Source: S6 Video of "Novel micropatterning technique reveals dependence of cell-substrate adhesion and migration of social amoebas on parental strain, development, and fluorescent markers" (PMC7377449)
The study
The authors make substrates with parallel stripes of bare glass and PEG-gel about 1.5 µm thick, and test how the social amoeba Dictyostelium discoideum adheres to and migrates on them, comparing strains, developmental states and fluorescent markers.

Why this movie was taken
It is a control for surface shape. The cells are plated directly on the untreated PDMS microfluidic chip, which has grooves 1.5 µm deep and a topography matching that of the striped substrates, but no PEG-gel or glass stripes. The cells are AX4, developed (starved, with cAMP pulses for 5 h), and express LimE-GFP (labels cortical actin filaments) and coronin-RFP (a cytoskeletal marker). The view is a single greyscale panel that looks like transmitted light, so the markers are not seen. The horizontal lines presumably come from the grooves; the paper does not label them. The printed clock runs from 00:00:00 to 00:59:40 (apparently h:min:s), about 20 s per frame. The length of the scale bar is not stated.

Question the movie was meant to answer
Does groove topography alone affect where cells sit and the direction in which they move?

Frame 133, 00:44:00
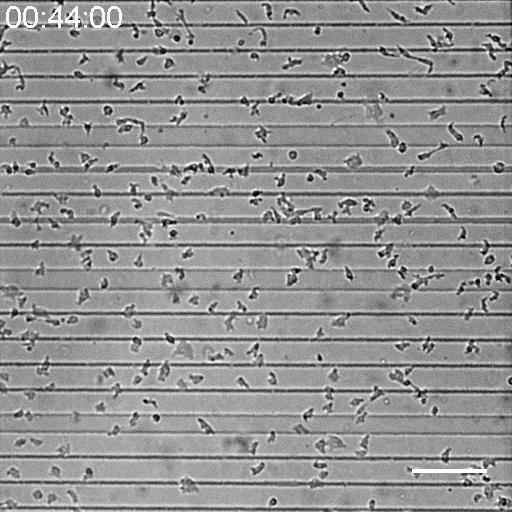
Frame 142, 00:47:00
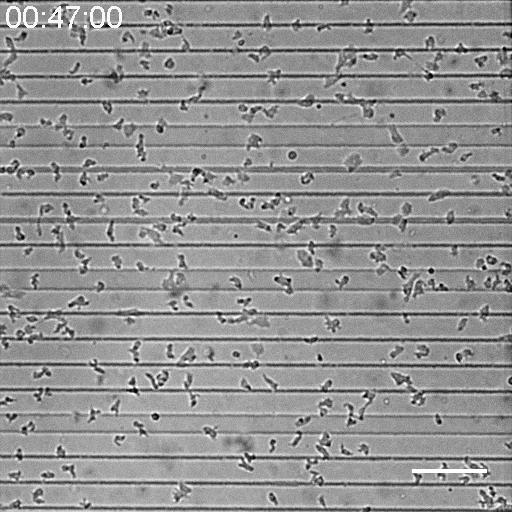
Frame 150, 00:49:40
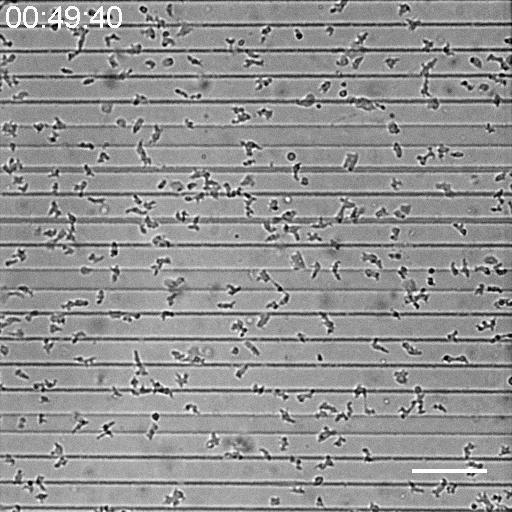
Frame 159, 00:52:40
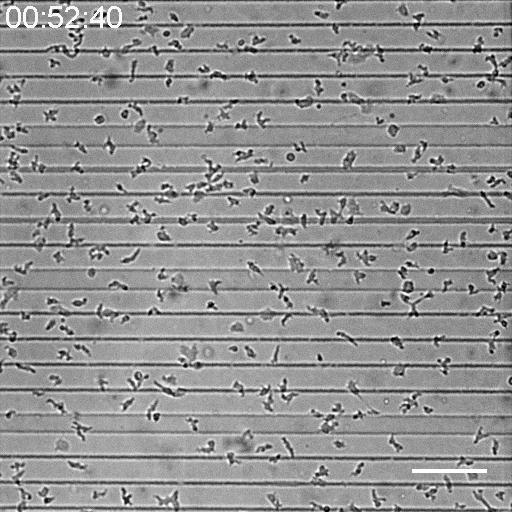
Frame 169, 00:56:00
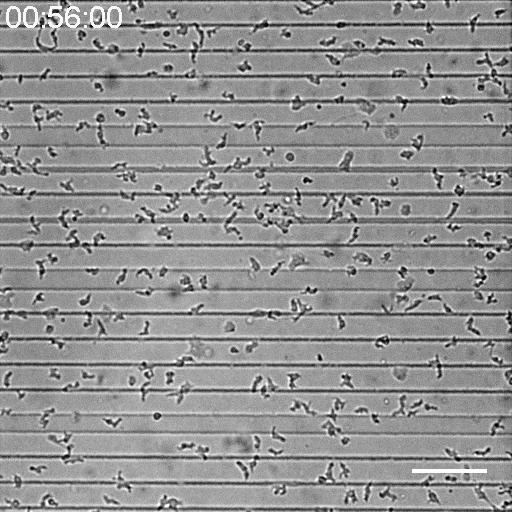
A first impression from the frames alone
The leftward drift may be a hidden weak wave, giving a 7-8 min rhythm after 41 min. Seen in the tracking: after the second surge, leftward movement is strongest in the lower field (about 70% after 48:20, 79% at 50-52 min) and then appears in the upper field (80% at 52-54 min) as it weakens elsewhere. That is the same lower-to-upper order and a similar delay of a few minutes to the clear surges. Inference: if this is a third travelling response, onsets fall near 41, 48-49 and 56 min, close to the 5-10 min period known for cAMP waves. The apparent 15 min gap would then be one weak wave between two strong ones. The alternation is itself unusual, and incomplete recovery from the strong wave could cause it.

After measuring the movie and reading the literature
Leftward drift between waves: no hidden wave shown
In one movie, starving amoebae kept a mild leftward bias (76 of 114 moving tracks) after a strong travelling wave of coordinated movement, but they did not pale or surge again and the front-like order is only a weak hint, so a hidden weak wave is not shown.

What could not be tested comes first: the movie has no cAMP reporter, no other movie of the paper is comparable, and there is one gap between waves. Neither a rhythm nor alternation can therefore be shown.

Developed Dictyostelium relay pulses of cAMP and run toward the source as each wave passes. This grooved-chip control shows such behaviour (the cAMP itself is inferred): a weak downward surge at about 6-10 min, a strong one entering the bottom near 41 min, and a third starting at the bottom at about 56-57 min. The strong surge climbs the field in about 3 min and is followed by slowing and paling.

The leftward drift is real: 76 of 114 moving tracks (67%) at 48-54 min, without stage movement. But it did not begin then. It was 88 of 128 (69%) at 42-48 min, because the strong wave itself drew cells down and left. In that wave's frame the bias appears with the surge, fades while cells are slow, and is seen again 6-9 min later.

A hidden wave should give paling, motion down as well as left, and an upward front. Paling stays within the no-wave range, whereas the same measure detects the weak first wave and an added 10% signal. Vertical motion is flat or slightly upward. The order is ambiguous: upward is preferred over simultaneous only at p=0.07, while both clear waves beat all 200 permutations, and the two-dimensional fit leaves the vertical order open and puts the right side first. Some measurements favour the wave: leftward velocity near 47 min reaches 0.36-0.42 of the strong wave, above all values at 14-30 min, though a similar hit occurs at 31 min. A wave a quarter as strong might pale too little to detect, and the vertical fit is biased downward in value just after the strong wave.

The best account is ordinary migration resumed after the strong wave. It is incomplete: for single cells the link across the pause is weak (r=0.12, n=112; r=0.21, n=132) and no greater than in control stretches, and ten cells outweigh the whole net displacement. A slow gradient or neighbouring centre may contribute.

The paper uses the movie only as a topography control and describes no waves in it. Movement in the wake of a wave is published (PMC4272253), as are irregular early waves and cells that miss a wave (PMC10027319). The 15-min gap needs no hidden beat.

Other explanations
1) Weak wave from the same source, 7-8 min rhythm. For: timing; leftward amplitude 0.36-0.42 above the 14-30 min null; upward-order hint p=0.07. Against: no paling beyond the null, no downward motion, left-moving vectors not paler than right-moving ones (29.83+/-0.22, n=484, vs 29.75+/-0.31, n=268). Caveats: wave 1 had paling 0.18 for motion 0.53, so a wave of 0.25 would pale only about 0.08, near the detection limit; and the vy fit is biased negative after wave 2 (a 0.3 injection reads 0.01), so it does not by itself rule out a small downward response. About 8%.
2) Slow gradient or another centre to the left, no wave needed. For: cells go left, not down. Against a wave from the left: the right half drifts first (0.66-0.70 left at 44-50 min), the left half later (0.62-0.64 at 50-54). About 20%.
3) Small samples or a few cells: accounts for the 70-80% figures and possibly their order (6-18 tracks per region and window; 3 of 52 region-windows before 40 min are also at least 70% left), not for the pooled bias.
4) Groove guidance: motion between waves is mildly horizontal (cos2theta about 0.2); gives the axis, not the sign.
5) Stage drift: excluded.

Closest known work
PMC4272253 (opened), nearest: Dictyostelium cells go on moving in the wake of an imposed travelling cAMP wave (later than 3 min), ascribed to memory of polarity. Same: movement after a wave. Differs: controlled waves and Ras reporter; here natural waves, and the direction turns from down-left to left. PMC10027319 (opened): early circular waves come at irregular intervals and cells can miss a wave while refractory, which fits gaps of about 35 and 15 min without alternation. PMC4938087 (opened): periods of 5-10 min and a refractory time of 5-10 min. One targeted search for strong/weak alternation in Dictyostelium returned none. Left as new: nothing demonstrated; only the unproved alternation idea.

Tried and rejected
Space-time maps of vx, vy, speed, frame difference and contrast; front-slope scan (15); wave-2 matched filter with empirical null, injections and row-permutation test with waves 1 and 2 as positive controls (15, 36, 38); 2D front fit with spatial-block bootstrap (17); 2-min tracks and per-cell persistence (16, 28; 19 failed on a syntax error and was rerun as 28); drift checks (1, 18). Rejected: per-cell memory as the whole cause; paling of left-moving cells. Not possible: rhythm or alternation, since the next surge, starting at the bottom at about 56-57 min, is cut off by the end of the movie.

